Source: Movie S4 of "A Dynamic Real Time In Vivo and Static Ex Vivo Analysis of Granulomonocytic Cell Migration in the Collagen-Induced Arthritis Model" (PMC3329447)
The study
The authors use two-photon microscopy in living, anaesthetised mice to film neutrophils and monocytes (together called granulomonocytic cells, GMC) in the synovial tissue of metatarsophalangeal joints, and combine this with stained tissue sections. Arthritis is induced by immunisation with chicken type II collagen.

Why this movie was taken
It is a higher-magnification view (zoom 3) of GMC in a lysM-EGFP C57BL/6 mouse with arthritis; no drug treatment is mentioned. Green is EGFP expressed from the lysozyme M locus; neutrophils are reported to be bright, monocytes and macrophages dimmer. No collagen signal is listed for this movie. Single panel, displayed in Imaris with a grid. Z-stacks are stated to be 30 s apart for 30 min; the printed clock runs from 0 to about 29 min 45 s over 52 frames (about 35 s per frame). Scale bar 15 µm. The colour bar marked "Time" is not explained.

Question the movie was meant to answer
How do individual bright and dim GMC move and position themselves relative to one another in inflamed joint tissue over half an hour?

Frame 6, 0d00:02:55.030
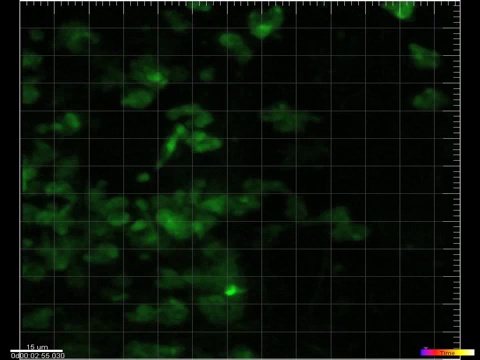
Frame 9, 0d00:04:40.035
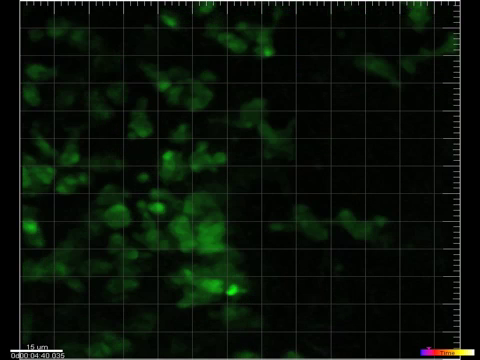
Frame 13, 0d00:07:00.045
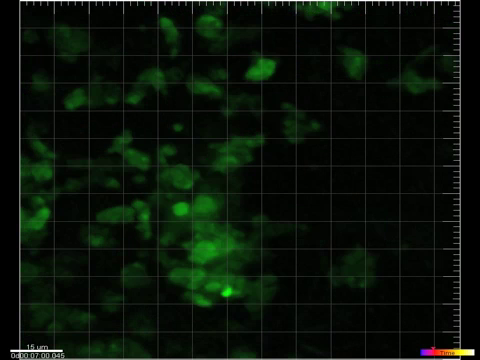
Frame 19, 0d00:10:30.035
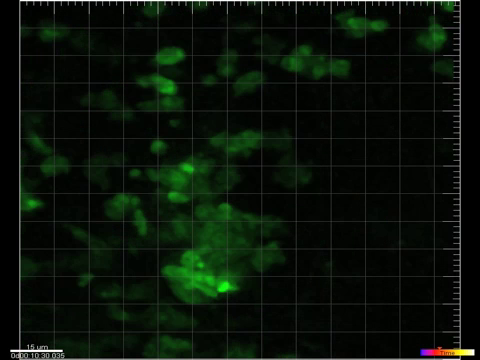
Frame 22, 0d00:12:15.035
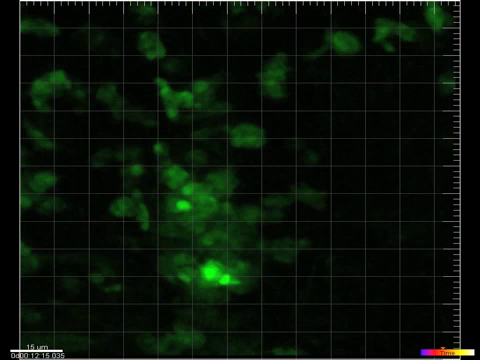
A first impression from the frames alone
Squeezed cell may leave behind a small stationary EGFP fragment. Seen: in frames 5-6 a bright profile is two bulges joined by a thin neck, its upper end held nearly still. In frame 8 there is a small upper spot separate from a compact bright body below. From about frame 11 to frame 21 a dim spot only about 2-3 µm across, smaller than a whole cell, sits almost where that upper end was held. Known: migrating neutrophils can shed membrane trails and cytoplasmic fragments from a stuck rear. Inference: the cell may have torn free of a tight point and left a piece. Continuity is not secure through frame 9, so an unrelated particle is possible.

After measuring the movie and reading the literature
Immune cell may leave its tail behind
In one cell in an arthritic mouse joint, a stretched body separates from its rear bulge and a green dot about 2 micrometres wide then stays near that place for over six minutes, which could be a torn-off piece of tail, though the flattened film cannot rule out an unrelated particle or part of another cell.

The decisive tests could not be run. Whether the neck breaks in every optical section, and whether the spot lacks a nucleus, needs the raw stacks or other dyes. What follows rests on one event in one flattened movie.

A neutrophil crawling through tissue must let go at the back; if the rear sticks, part of the tail can stay behind. In frame 4 a bright cell has a head and a tapering process; in frames 5-6 it is two bulges joined by a neck as material moves down and left. The lowest value along the neck is 70-83 in frames 5-6 and 13 in frame 7. The trailing bulge fades, and from frame 10 an isolated spot about 2.3 x 1.75 µm remains, holding near 60 grey levels until frame 18. It keeps within about 0.4 µm of a fixed offset from a bright landmark in frames 11-19 and is lost after frame 21. This much is seen, so the first reader's observation stands.

That the spot is the torn tail is inference. Against it: a dim object overlaps the spot in frames 8-9; the earlier bulge lies about 2 µm away, when landmarks disagree by up to 1.5 µm; most of the bulge's fluorescence is unaccounted for; cells cover the site in frames 1-4; and a similar stationary spot elsewhere was there before this cell touched it. For it: in drift-corrected coordinates a lasting isolated spot appears at 0.08-0.16% of random sites and after 2-4 of 176 other bright-body profiles. An earlier version of this test failed its positive control and is discarded. Among 101 stretched profiles I saw no second clear break with a residue, so nothing here says the behaviour is general. I put a tail remnant at 0.5, a pre-existing particle at 0.2, part of another cell at 0.2, two overlapping cells at 0.1. What held the rear is untested.

The paper does not report it. Figure 3B shows this movie, and its 4 min panel marks only the compact body; Figures 1, 2, 4, 5 and S1 do not show the event. The other movie opened is too coarse.

The process is established: mouse intravital work counts GFP-positive neutrophil fragments of about 2 µm radius where tails stick in venules, and others describe trailing-edge microparticles and trails. If real, only the place is new: synovium beside a cluster.

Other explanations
1. Pre-existing particle hidden until f8: about 0.2. For: the second stationary spot seen alone before contact; f1-4 occluded. Against: site dimmer than the spot in f5 and f7, within registration error; low chance rate.
2. Tip or optical edge of another cell: about 0.2. For: joined to the dim object in f8-9 (minimum 49 and 55); a link outside the stack or projection cannot be seen. Against: the dim object leaves and the spot stays alone.
3. Two overlapping cells, the upper moving in depth: about 0.1. For: similar bulges in f5. Against: one tapered profile in f4, neck well above background in f5-6.
4. Display or compression artefact: below 0.02. Persists over 11 frames, drifts with tissue; no repeated frames.

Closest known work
Nearest opened: PMC13694715, mouse intravital; spherical GFP+ neutrophil fragments of about 2 µm radius, more in Gpr84 knockout but also counted in wild type, with stuck elongated tails. Same: size class, stuck tail, deposited fragment. Differs: in and around venule walls. Left as new: only the place (inflamed synovium beside a forming cluster), and only if the event is real; a vessel at the site is not excluded.
PMC7806483 (opened): elongated uropods detach and form trails, filmed in vitro; isolated vesicles 50-600 nm.
PMC6456621 (opened): two-photon; neutrophils elongate and deposit microparticles at the trailing edge on leaving vessels.
PMC10431918 (opened): Lyz2-GFP cells stretch and their uropods detach late; no fragments in the passages read.
PMC13419584 (opened): motile anuclear neutrophil cytoplasts in lung capillaries; not a stationary residue.
Hyun 2012 and Lim 2015 could not be read (ids from memory) and are known here only as cited. A check gave joint vesicle work by title and abstract only.

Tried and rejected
Chance test at fixed image coordinates: failed its positive control through tissue drift; replaced by a check. Presence before the dumbbell by registration: occluded in f1-4, weakly negative in f5 and f7. First landmark track began on a wrong object, redone. The automatic track of the second spot hops between objects after about f12 and is not used as one track. Fluorescence budget of the body: unusable because dim cells overlap. Lower spot at (144,177) as a second shed piece: rejected, visible alone from f3-4. Repeat events among 101 stretched profiles: no other clear break with residue.

